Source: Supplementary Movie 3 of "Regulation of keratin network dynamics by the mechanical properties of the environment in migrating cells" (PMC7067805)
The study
The authors film single primary human epidermal keratinocytes (from neonatal foreskin), seeded sparsely so that they can move on their own, and measure the motion of the keratin filament network inside them on surfaces with different coatings, shapes and stiffness.

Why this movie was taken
It is an example of a cell restricted to a straight, 15 µm-wide stripe of fibronectin made by deep-UV micropatterning on a glass coverslip. The cell was transiently transfected with keratin 5 fused to YFP (K5-YFP, green), which labels the keratin network. Top panel: K5-YFP fluorescence by confocal microscopy; the paper says its live recordings are focused on the lower (ventral) part of the cell. Bottom panel: the corresponding bright-field image of the same cell. 63x objective, 1 image per min, 30 frames; the printed clock runs from 0 to 29 min. Scale bar 10 µm.

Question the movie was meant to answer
On a narrow straight stripe, what shape does the cell take, does it move, and how is its keratin network arranged and how does it change over time?

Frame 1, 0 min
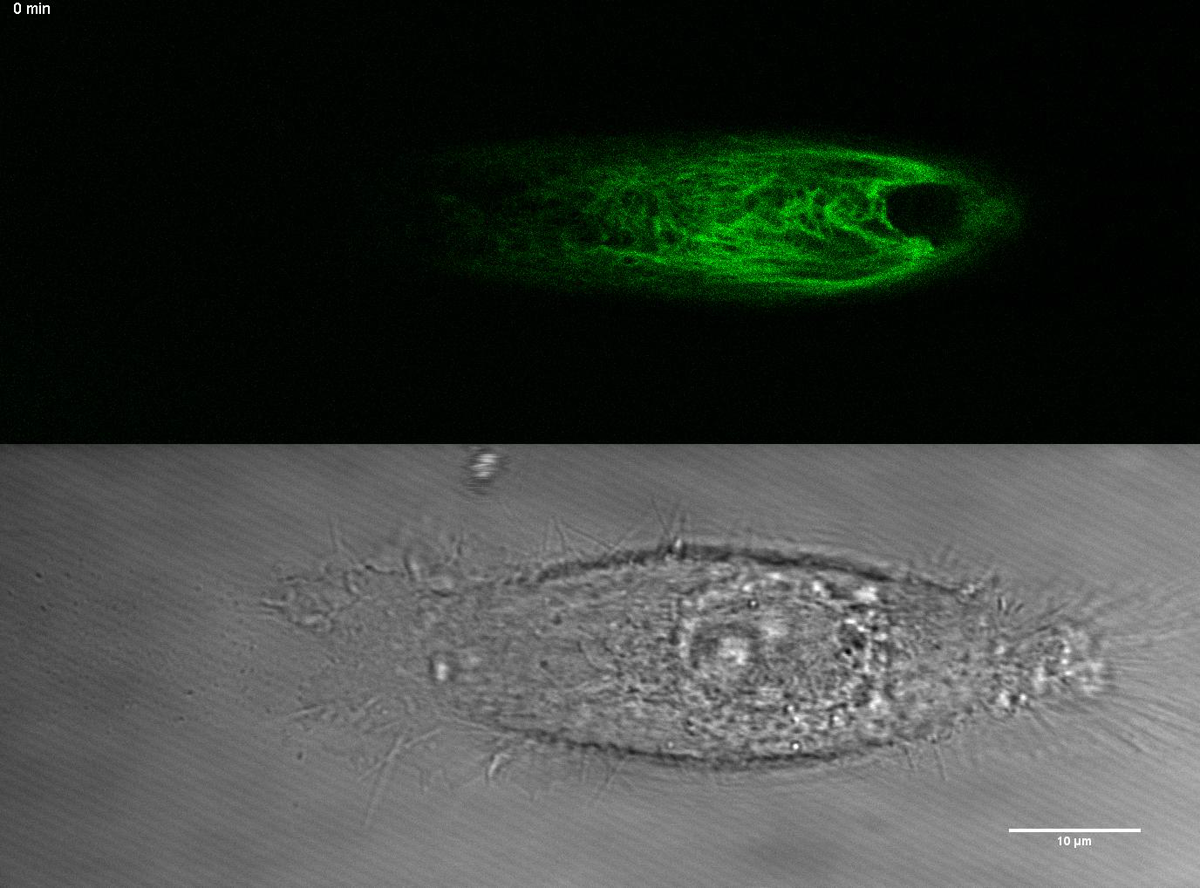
This is a single human basal keratinocyte, whose shape is set by where its integrins can hold fibronectin and whose mechanical resilience comes largely from keratin. Keratin 5 normally pairs with a type I partner, chiefly keratin 14, and K5-YFP joins these filaments. In other epithelial cells, new filaments form near the periphery, often close to adhesions to the matrix, then move inward and bundle, and some disassemble into subunits for reuse (PMC4805305, PMC7924876). Actin, meanwhile, drives protrusion and contraction. The experiment asks how this network is arranged and moves when adhesion is confined to one axis.

The cell has stretched into a spindle about 60 µm long and roughly as wide as the stripe, with thin fibres along its flanks. It already looks polarised: one end spreads as a thin, ragged lamella, while the other narrows to a tail that carries a granular clump and a fan of fibres, probably retraction fibres. The lamella is therefore the likely front, though one frame cannot prove movement. The keratin network is densest beneath and around the nucleus and toward the probable rear, with flank bundles running lengthwise and a looser central mesh; little signal reaches the lamella. Bundles curve around a keratin-free pocket behind the nucleus, possibly a vacuole or a gap in the network.

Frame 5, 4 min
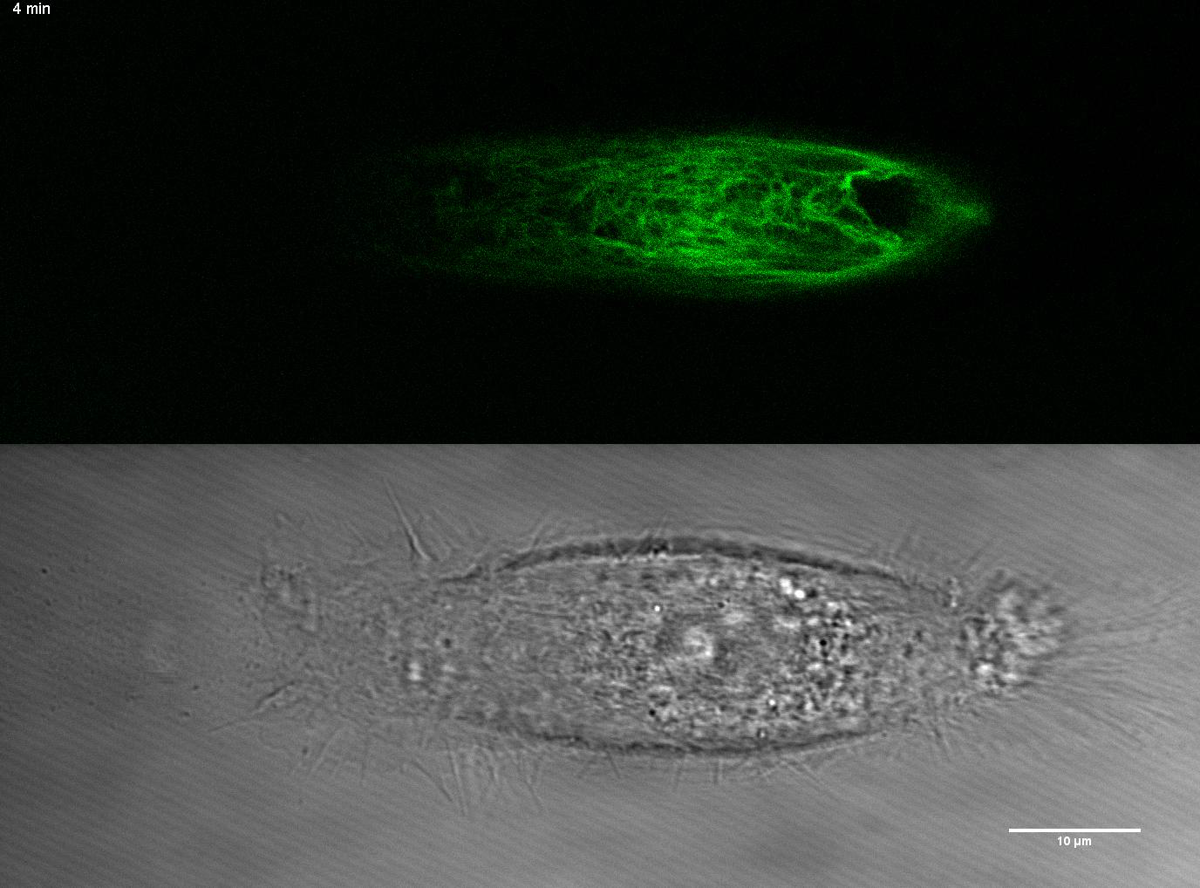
The keratinocyte is now migrating along its stripe, lamella first, which confirms the polarity suspected earlier. Its nucleus has moved forward by nearly 3 µm relative to the coverslip (0.7 µm/min) and its narrow rear by about 2.5 µm, while the ragged front has gained less. The rear is therefore being pulled in, leaving fibres behind; the likely cause is actomyosin contraction with adhesion release, though neither is labelled. Thin flank protrusions change from minute to minute without carrying the cell sideways.

The keratin network does not move as one piece. Around and behind the nucleus, the same branches, flank bundles and pocket travel with the cell body, but the mesh ahead moves more slowly the further forward it lies: about 0.3 µm/min 12 µm ahead of the nucleolus and about 0.1 µm/min at 18 µm. The front filaments therefore seem held in place while the body approaches them. Even so, the limit of visible K5-YFP advances about 3 µm, perhaps through new assembly, although focus could contribute.

At the rear, the pocket shortens from about 5 to 4 µm and the keratin gathers into a sharper point, consistent with compression by the retracting tail. No clear vacuole rim matches the pocket in bright-field, which favours a network gap.

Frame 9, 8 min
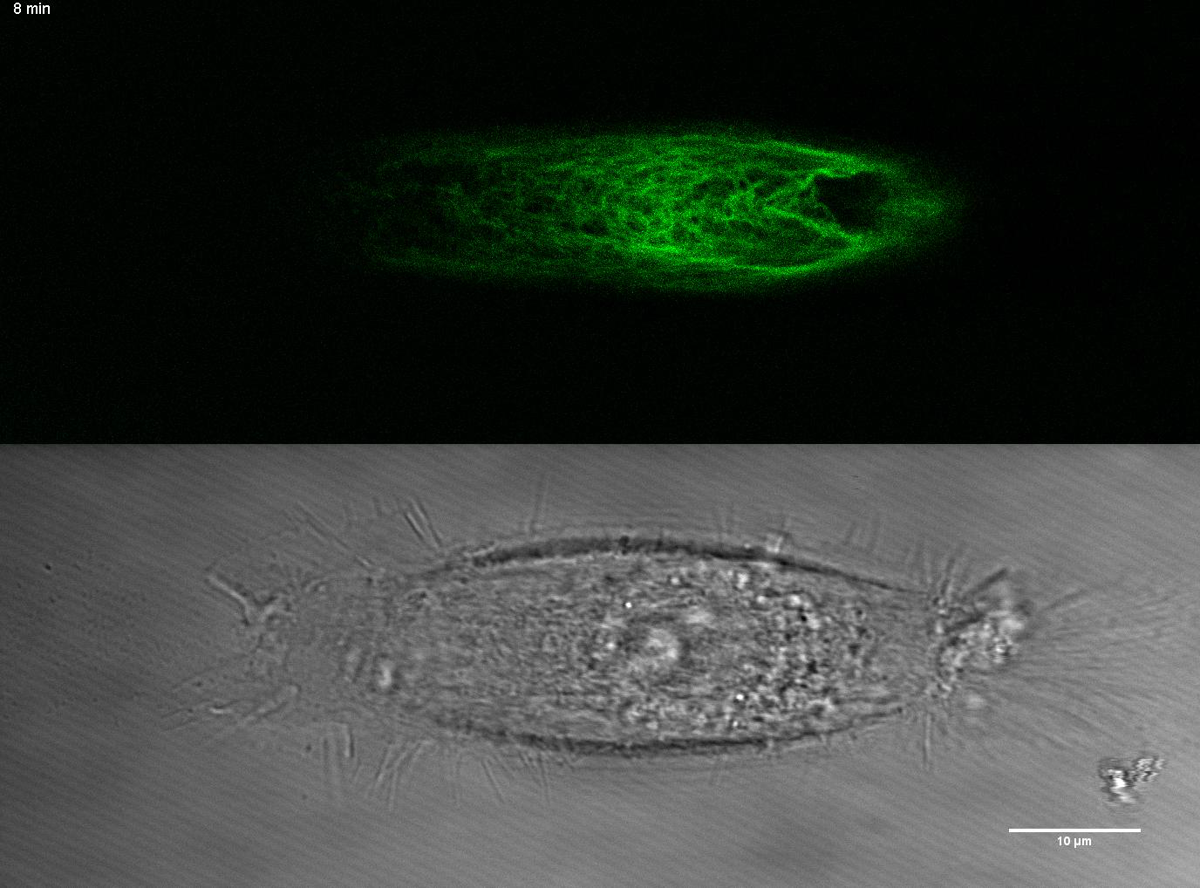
The keratinocyte keeps gliding along its stripe at a fairly steady pace, its nucleus and rear tip each advancing close to 3 µm in four minutes (about 0.7 µm/min). The ragged front now roughly keeps pace, so the spindle holds its length: protrusion and tail retraction look balanced, probably through actin assembly ahead and contraction with adhesion release behind.

The rear half of the keratin network is carried along with the cell. The branch point and pocket behind the nucleus shift forward by about 3 µm, similar to the nucleus, and remain recognisable. Two bundles ahead of the pocket straighten into a clearer V, suggesting tension along them, while the pocket itself changes little.

The mesh toward the lamella, by contrast, hardly moves over the coverslip, and the cell body advances toward it. By 8 min gaps open in this front mesh, and its filaments and the flank bundles beside it become visible further forward by about 3 µm. Because the filaments behind that limit are nearly still, carriage cannot explain the extension; new assembly is more likely, though focus could contribute. K5-YFP at the rear point becomes fainter and more diffuse, perhaps through local remodelling, or because the retracting tail lifts out of focus.

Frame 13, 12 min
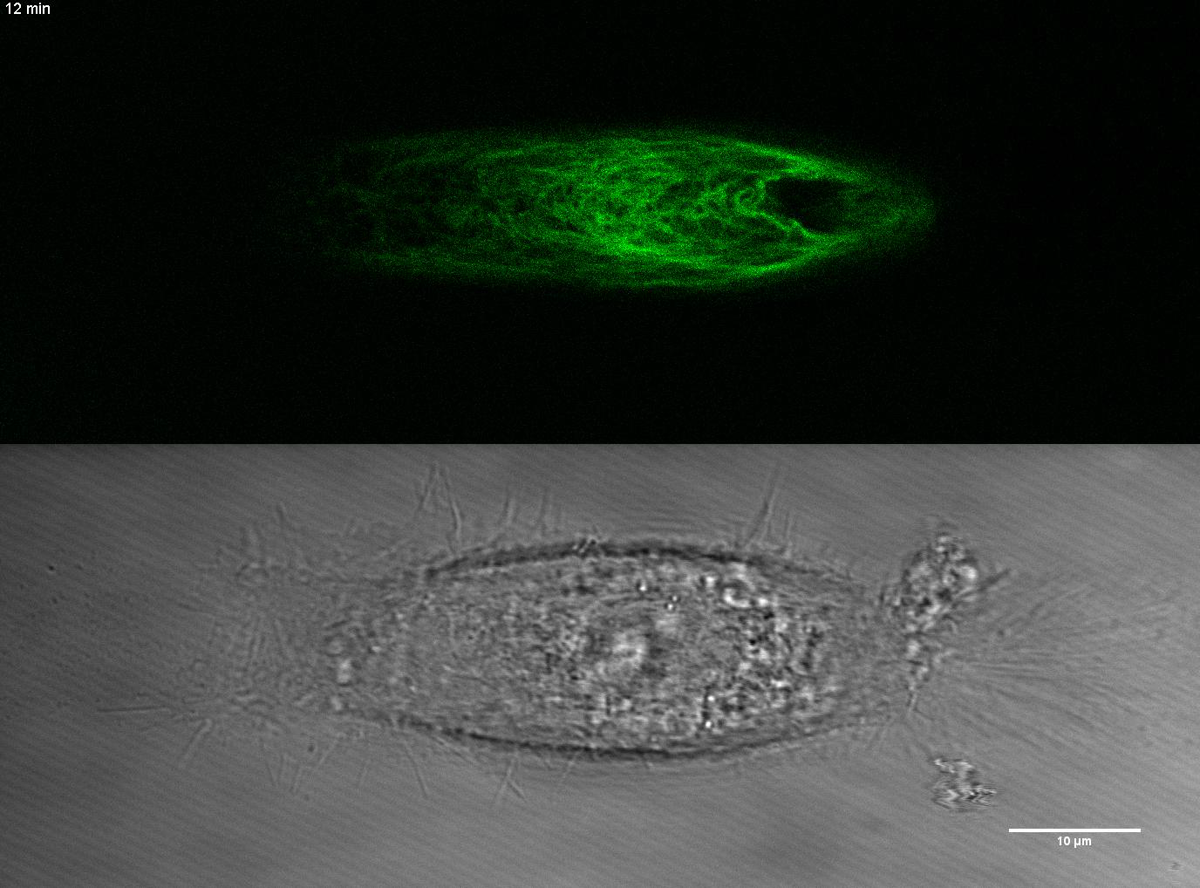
The keratinocyte keeps migrating along its stripe at a similar pace: the nucleus advances about 2.6 µm in four minutes (nearly 0.7 µm/min) and the rear of the keratin network about 2 µm. At the front, the lamella flattens and sends thin, filopodium-like processes ahead.

Behind the nucleus, the keratin remodels. Early in the interval, the fine strand closing the front of the keratin-free pocket disappears as a separate strand, so the pocket opens into the V, probably because it broke, merged with a neighbouring bundle or left focus. The V then bends, its apex rounding into a hook. This suggests slack or compression, perhaps because keratin nearer the rear moves slightly faster than keratin beneath the nucleus, and weakens my earlier tension reading. The flank bundles remain continuous and lengthwise, so the wider scaffold holds.

Toward the lamella, filaments stay almost stationary on the coverslip while the nucleus closes in on them. By 11 min, fresh arcs of K5-YFP stand out ahead of the older mesh, enclosing rounded gaps. Filaments are therefore probably being added at the front rather than pushed there.

The granular clump at the tail swings sideways relative to the cell body, so it is probably attached debris or shed material.

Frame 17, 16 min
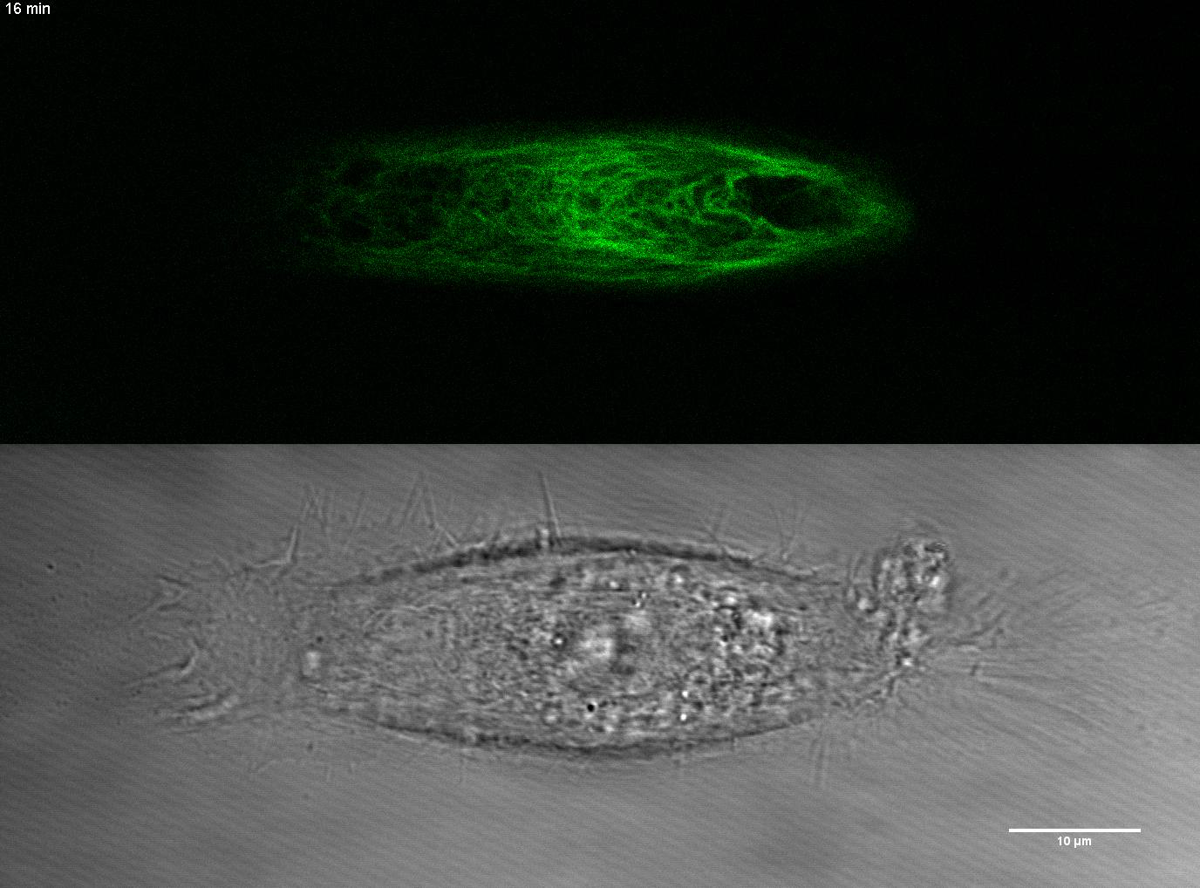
The keratinocyte keeps crawling along its stripe, slightly more slowly: the nucleus advances about 2.2 µm in four minutes (0.55 µm/min). Its front is most active: the lamella sends out short, curled folds and spikes that come and go from minute to minute, probably actin-driven ruffling, and it ends further forward.

Behind the nucleus, the hooked bundle and its kinked side branch move forward with the nucleus, while the rear edge of the network gains slightly less, about 1.9 µm. The pocket lengthens from about 4.5 to 6 µm, mostly between 14 and 15 min, when diffuse keratin at its back clears and the rear point sharpens; focus may contribute to so abrupt a change. This weakens my idea that an advancing rear compresses the pocket, although the persistent kink still suggests local slack.

Toward the lamella, the rounded gaps become most distinct at 14 to 16 min, with the same gap staying in place on the coverslip as the cell body moves toward it. The arcs at its front slip rearward at roughly 0.2 µm/min relative to the coverslip. This is an inward keratin flow, probably coupled to actin retrograde flow, although actin is not labelled here. The lengthwise flank bundles persist.

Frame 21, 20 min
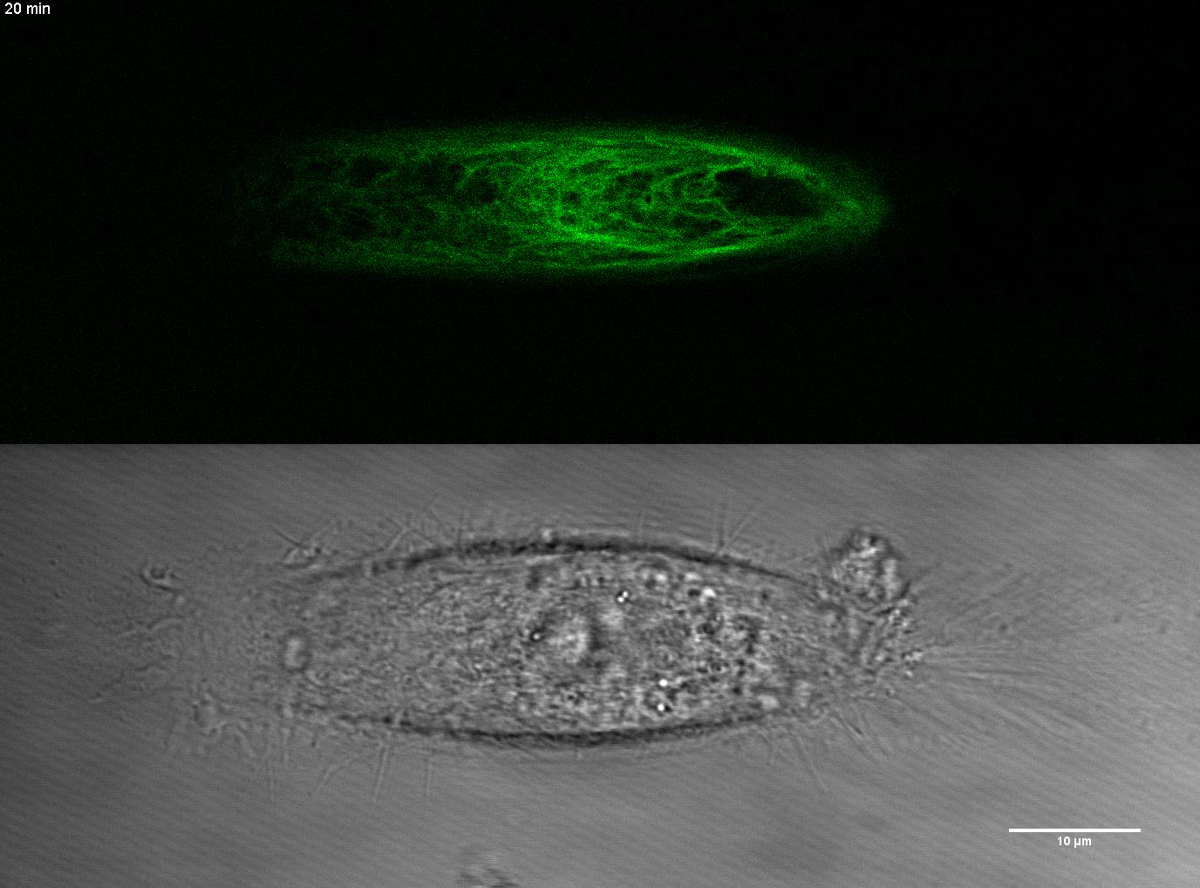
The keratinocyte continues along its stripe, slowing slightly again: its nucleus advances about 2.1 µm in four minutes (0.5 µm/min) and the keratin rear about 1.8 µm. Its lamella raises a sharp fold at 17 min, then flattens into a thin sheet with fine forward processes, consistent with a cycle of actin-driven ruffling and spreading. Retraction fibres remain behind the shortening tail.

Keratin is extending toward this front. The limit of faint K5-YFP advances about 3 µm, outpacing the nucleus, yet the filaments just behind that limit stand still on the coverslip. Neither carriage nor forward stretching explains this, so new filaments are probably assembling at the front, although focus may contribute. In migrating HaCaT keratinocytes, filaments form at new hemidesmosomes near the leading edge and stay anchored there (PMC7924876), which would fit. Rounded gaps now lie closer to the nucleus, largely because the nucleus is catching up with them.

Behind the nucleus, the pocket travels with the cell. The kinked side branch largely straightens by 18 min and joins the flank bundle more smoothly, suggesting that local slack is being taken up, while the lengthwise flank bundles stay continuous.

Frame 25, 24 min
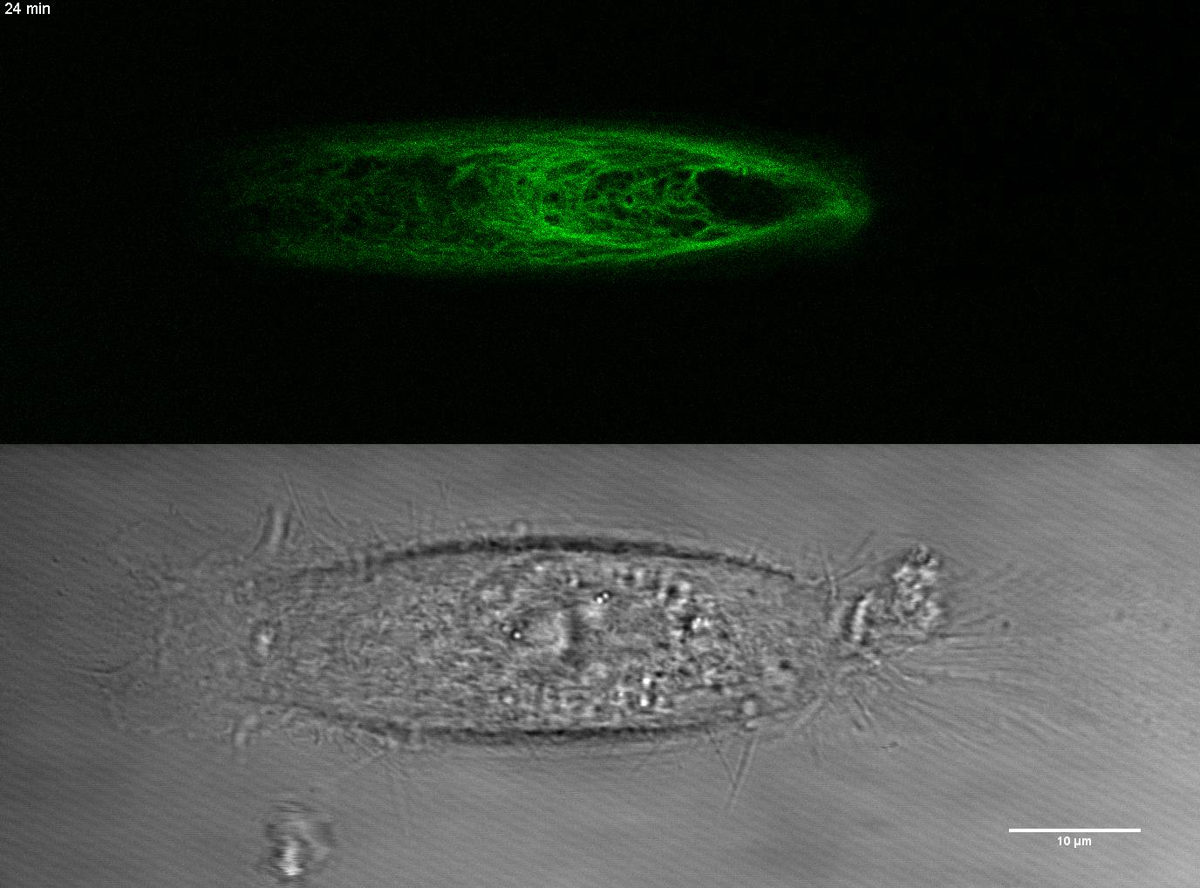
The keratinocyte keeps migrating but slows further: its nucleus advances about 1.7 µm in four minutes (0.4 µm/min) and the keratin rear about 1.2 µm. Its front does not slow equally. The lamella curls into folds at 21 min, then spreads by 24 min into a thin, rounded sheet with fine processes, while a vesicle-like body at its base moves forward roughly 2.5 µm. The front of the cell is therefore stretching ahead of the nucleus, probably because actin-driven protrusion is outrunning tail release.

Keratin again follows this front, its visible limit reaching just over 2 µm further, while the filaments near that limit hardly move over the coverslip. The large gaps toward the lamella break up into a finer, brighter mesh, so the earlier opening was transient; filament addition is likely, though focus may contribute. By 24 min a strand lying across the cell axis begins to show in this mesh.

Behind the nucleus, the pocket travels along without a clear change in length, as the flank bundles converge into a sharper, brighter rear point, consistent with the tail narrowing. The side branch now meets its flank bundle through a small fork, showing continued local remodelling within a persistent scaffold.

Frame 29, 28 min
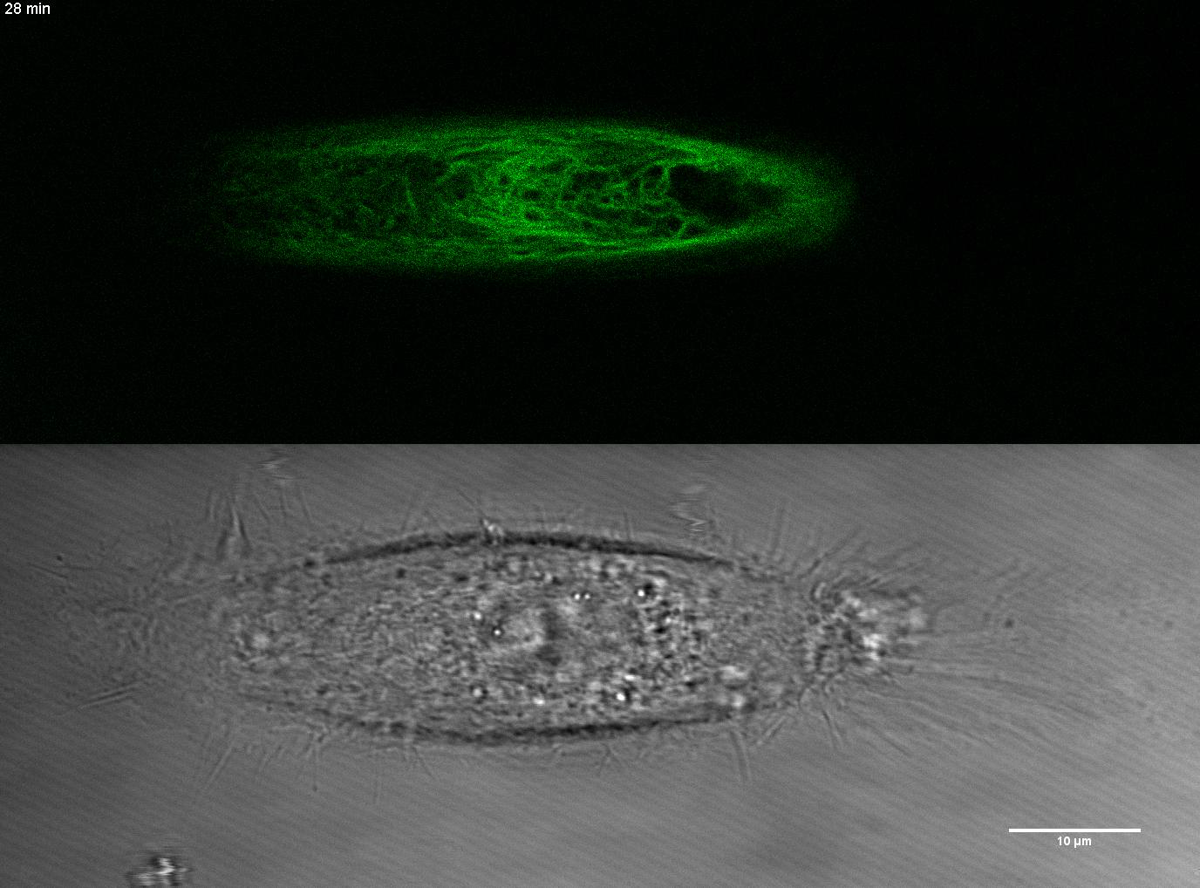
The keratinocyte hauls its body along the stripe slightly faster again, its nucleus advancing about 2.1 µm in four minutes (0.5 µm/min), and the front no longer outruns it. The lamella continues to fold and spread without clear net gain, the vesicle-like body at its base moves less than 1 µm, and the limit of visible keratin gains only about 1.5 µm, so the forward stretch seen earlier has paused and the body is catching up.

The keratin network changes most at the rear. Its sharp point becomes a broad, diffuse cap, clearly by 27 min, while its edge advances about 2 µm, keeping up with the nucleus and faster than in the previous interval. The tail may be shortening and rounding as adhesions release, spreading the converged bundles, though a shift out of focus could also blur them. The pocket keeps its place behind the nucleus and becomes slightly broader, with a hazier back; the fork beside it persists.

Ahead of the nucleus, the mesh stays fine, and the strand lying across the cell axis stands out from 25 min. This strand creeps forward at about half the speed of the nucleus, so it lies where nearly stationary front keratin is being gathered into the moving body.

